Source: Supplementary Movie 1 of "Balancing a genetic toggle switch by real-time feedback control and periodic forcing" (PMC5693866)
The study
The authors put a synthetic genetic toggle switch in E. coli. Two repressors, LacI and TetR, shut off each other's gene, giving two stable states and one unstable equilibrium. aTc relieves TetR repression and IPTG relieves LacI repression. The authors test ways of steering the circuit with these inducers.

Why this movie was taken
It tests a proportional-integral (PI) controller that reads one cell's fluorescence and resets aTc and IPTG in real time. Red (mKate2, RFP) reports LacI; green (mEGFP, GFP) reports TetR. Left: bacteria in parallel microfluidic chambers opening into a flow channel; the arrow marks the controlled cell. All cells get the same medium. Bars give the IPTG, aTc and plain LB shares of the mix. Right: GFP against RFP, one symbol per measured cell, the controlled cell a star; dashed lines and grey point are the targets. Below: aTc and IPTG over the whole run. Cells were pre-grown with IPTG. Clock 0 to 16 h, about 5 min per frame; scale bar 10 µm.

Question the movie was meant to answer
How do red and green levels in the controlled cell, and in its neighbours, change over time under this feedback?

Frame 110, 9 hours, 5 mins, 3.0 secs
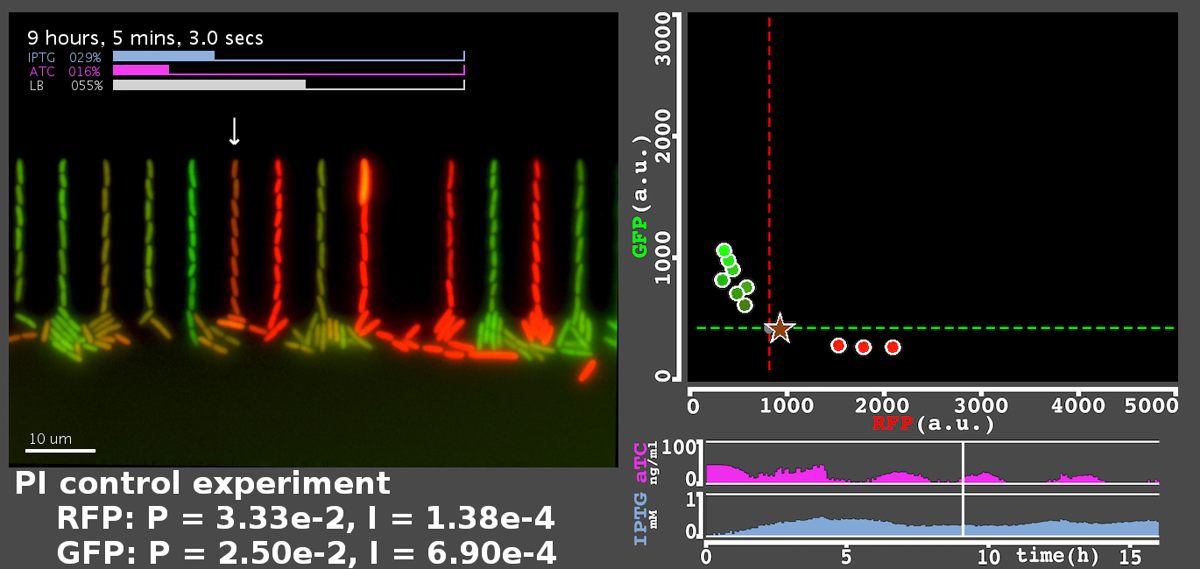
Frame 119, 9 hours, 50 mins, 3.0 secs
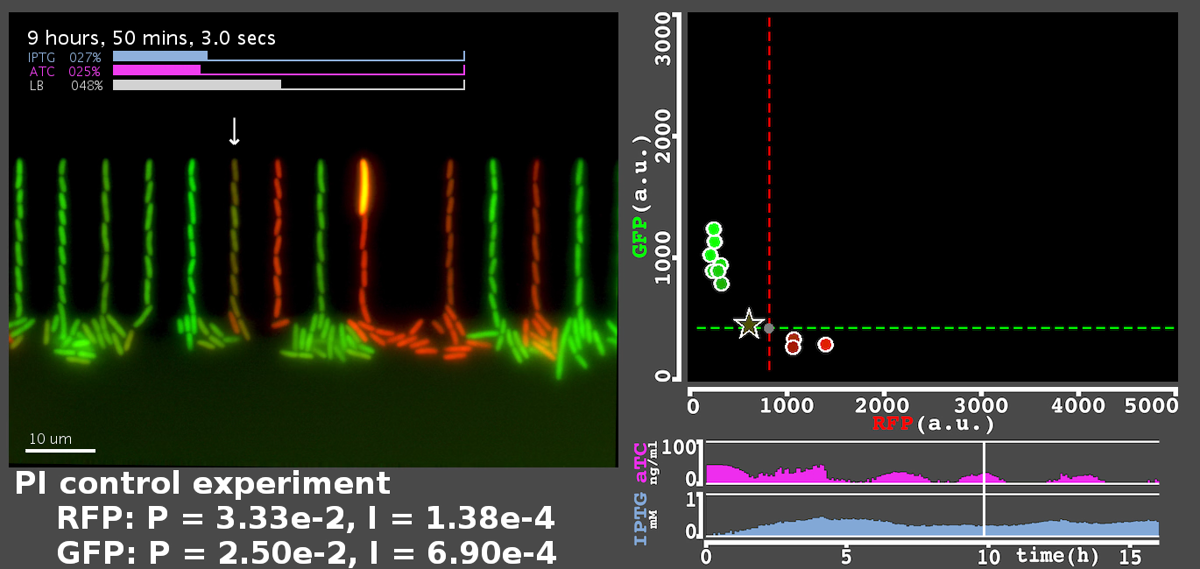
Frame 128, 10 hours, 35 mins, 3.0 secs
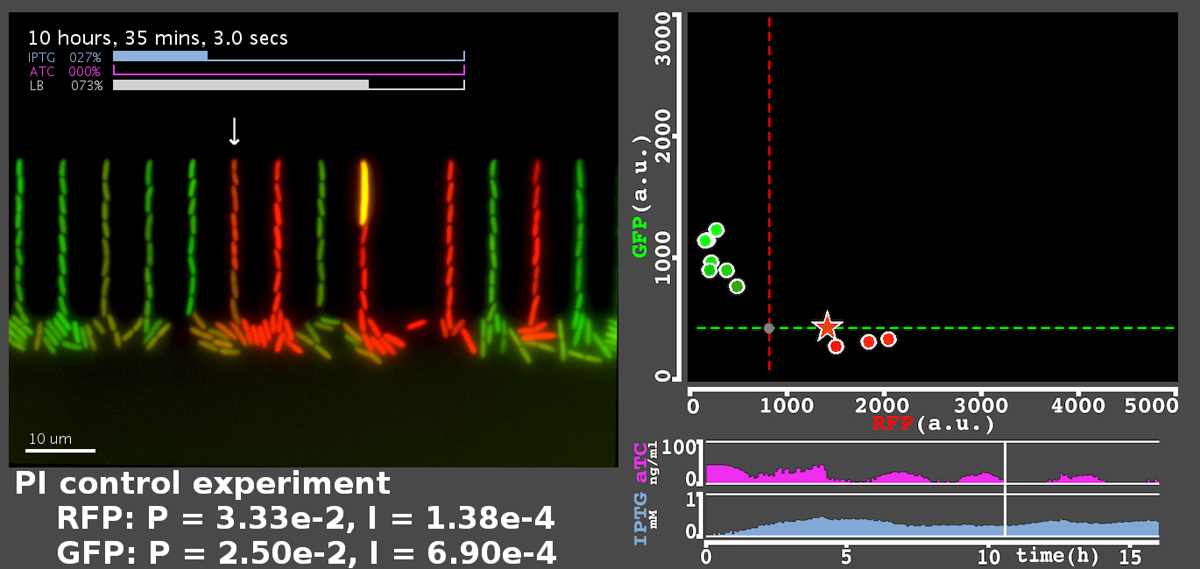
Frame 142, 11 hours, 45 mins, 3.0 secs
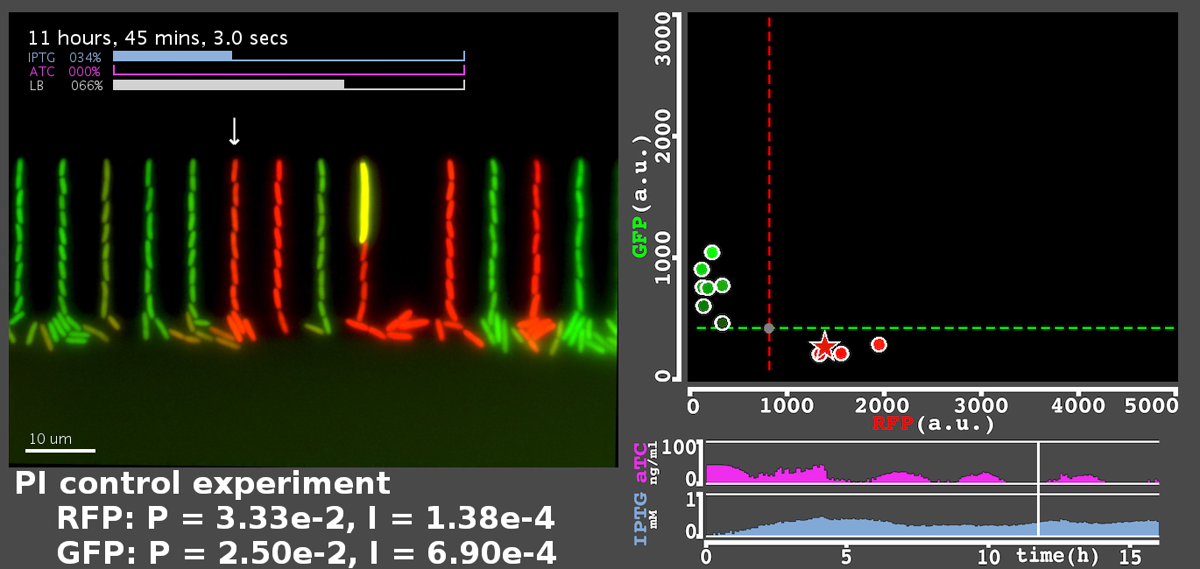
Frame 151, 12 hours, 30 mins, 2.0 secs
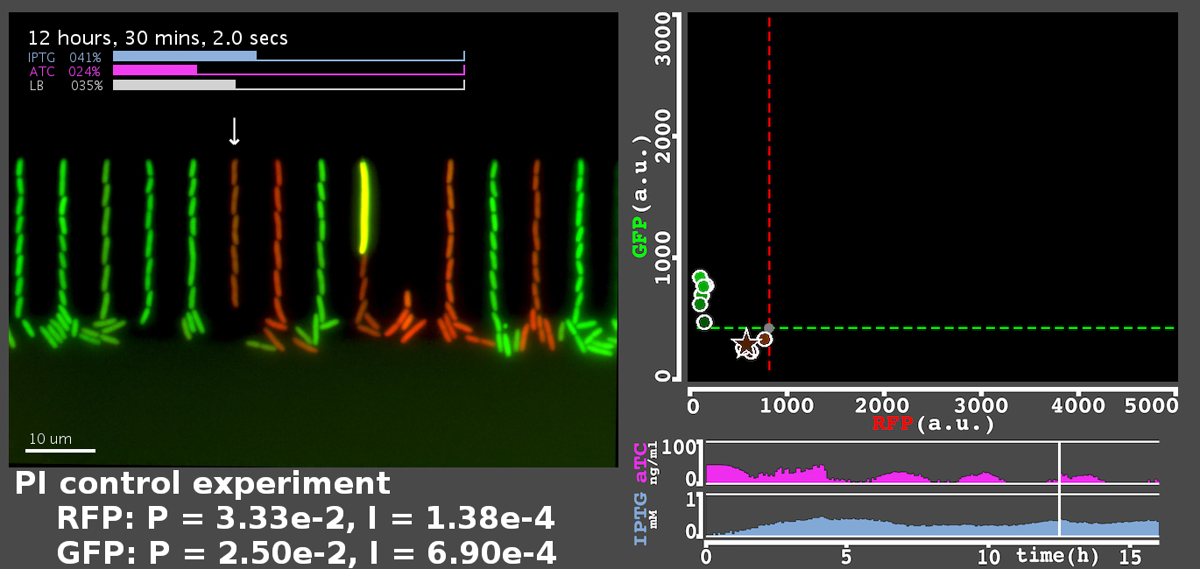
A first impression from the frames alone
The filament appears to elongate at a nearly constant absolute rate, not exponentially. Seen: from 9:05 to 16:00 this cell lengthens about 3.5-fold without a visible septum. The successive gains already noted (about 25, 15, 30, 10, 25, 10 and 20% over unequal intervals) show relative growth falling from roughly 0.5% to 0.2-0.3% per minute. My rough re-measurement from the close-ups gives similar added length per minute throughout. Established: many E. coli filaments blocked only in division keep growing about exponentially, whereas cells that cannot replicate their chromosome outgrow their DNA and grow closer to linearly. Inference: this cell may be limited by DNA template or by a fixed number of growth sites, not just by loss of FtsZ function. If the toggle sits on a multicopy plasmid that keeps replicating, that could also explain why both reporters first become so bright. Confinement, poor feeding at the closed end or ageing are rivals.

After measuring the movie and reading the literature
Non-dividing E. coli lengthens at near-constant speed
One E. coli cell at the closed end of its channel stopped dividing and lengthened from about 4 to 21 micrometres over eight hours by a nearly fixed amount per minute, while cells around it kept growing exponentially, doubling about every 37 minutes.

What is missing comes first: nothing in these movies labels DNA, replication, stress or plasmid number, so the proposed cause cannot be tested. The growth curve can.

One E. coli cell at the closed end of its channel divides for the last time near frame 88 and then lengthens for more than eight hours undivided. Measured in every frame from 98 to 193, it grows from about 4 to 21 µm, adding about 0.035 µm each minute, while its relative rate falls from 0.7 to 0.24 % per minute. A straight line beats a one-rate exponential (dAIC 211 overall, 283 for frames 98-178). It is not perfectly straight: the late rate is 0.043-0.050 µm/min and a slightly curved fit is better still.

The method sees exponential growth where it exists: 325 of 325 septum tracks in 11 chambers favoured it. Cells just below the filament grew normally, as did 10 of 10 other innermost cells. That argues strongly against starvation at the closed end. Unsaturated red and green show no widening, and unsaturated red, available only late, shows no septum.

A division block alone is a poor account, because it predicts an unchanged relative rate. Replication-arrested E. coli do converge on linear growth (PMC11666246), so the first reader's DNA idea is plausible. But this cell was already slow at normal size, 0.045 per 5 min against 0.079-0.099 in 10 others, and had dipped to 0.061 before its last division. That dip is one short stretch, and a neighbour once averaged 0.070 without filamenting. Dilution of DNA by lengthening cannot have started the slowdown, though birth with too little template could have. I favour, as inference, a damaged or ageing cell with a low capacity that did not scale with size. Extra plasmid is not needed for the brightness, since slow growth lets stable reporters pile up; but red later faded faster than lengthening explains, so that account is incomplete.

Other movies support the law only in part. Of three slow bright innermost cells measured, one in movie 2 was near-linear at half the speed and slowing, one in movie 2 stalled, and one in movie 4 slowed towards arrest. The late acceleration here, as the cells below vanish, leaves some room for mechanical load.

The paper excludes cells that filamented by a preset rule, and Figs 2 and 3 plot only fluorescence. What is new is one time course of a spontaneous filament, within a known kind of behaviour. A test would label nucleoids and an SOS reporter in innermost cells and ask whether DNA stays fixed as length rises.

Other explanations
1. DNA-limited growth (replication block or damaged chromosome), about 25%. For: replication-arrested E. coli filament at constant width and converge on linear growth, unlike FtsZ-depleted cells that keep replicating (PMC11666246). Against: this cell was slow at normal size, so dilution by lengthening cannot have started the slowdown; full linearity there needed a large DNA dilution. A cell born short of template stays compatible. The needed test, a DNA label, cannot be run.
2. Division block alone with normal growth, under 3%: predicts a constant 0.019/min; measured 0.007 falling to 0.002.
3. Poor feeding at the closed end, under 3%: 10 of 10 other innermost cells and the cells below it grew normally.
4. Friction or load as the main cause, about 7%: documented in long channels (PMC5938360). Rate changed little while the cells below dwindled, but the late acceleration as they vanish is what load release predicts.
5. Saturation, hidden septa or widening, about 2% (septum test covers late frames only).
6. Old-pole ageing or light damage as the starting cause: compatible with the best explanation, not separable.
7. Plasmid amplification (the plasmid is a 10-12 copy ACYC type): neither needed nor excluded.

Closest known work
Nearest: PMC11666246 (opened, passages read). Same: undivided E. coli of constant width whose growth becomes sub-exponential and tends to linear when DNA stops increasing, unlike FtsZ-depleted filaments. Differs: imposed CRISPRi/dnaC block and labelled DNA; here an untreated cell, already slow before it became long. What is left as new: one time course of near-linear growth in a spontaneous filament.
PMC4836754 (opened, passages): csrA old-pole cells stop dividing, lack a chromosome and hardly elongate. Differs: mutant, no long filament.
PMC12802146 (opened, passages): growth of mother cells declines with the share of the cell taken by aggregates. No filament growth law in the passages read.
PMC5938360 (opened, passages): friction limits growth in dead-end channels; ordinary cells, arrest only in long channels.
PMC8594916 (abstract only): asymptotically linear growth in a tip-growing bacterium.
PMC2902570 (tried as the 2010 mother machine paper): not in the open collection, unread.

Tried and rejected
Saturation bloom as the source of the fat look or of the linear law. Hidden septa in late frames. Field-wide slowing or feeding limits. Red decay as an independent growth gauge: red fell faster than lengthening explains, so it was not used, and it counts against a pure dilution account. The automatic first-septum trace in movie 4 jumped across a division, and the mean first-septum steps after frame 98 in the filament chamber are unreliable; neither supports the growth law. The first reader's '3.5-fold from 9:05' is about right; from frame 98 it is about fivefold.

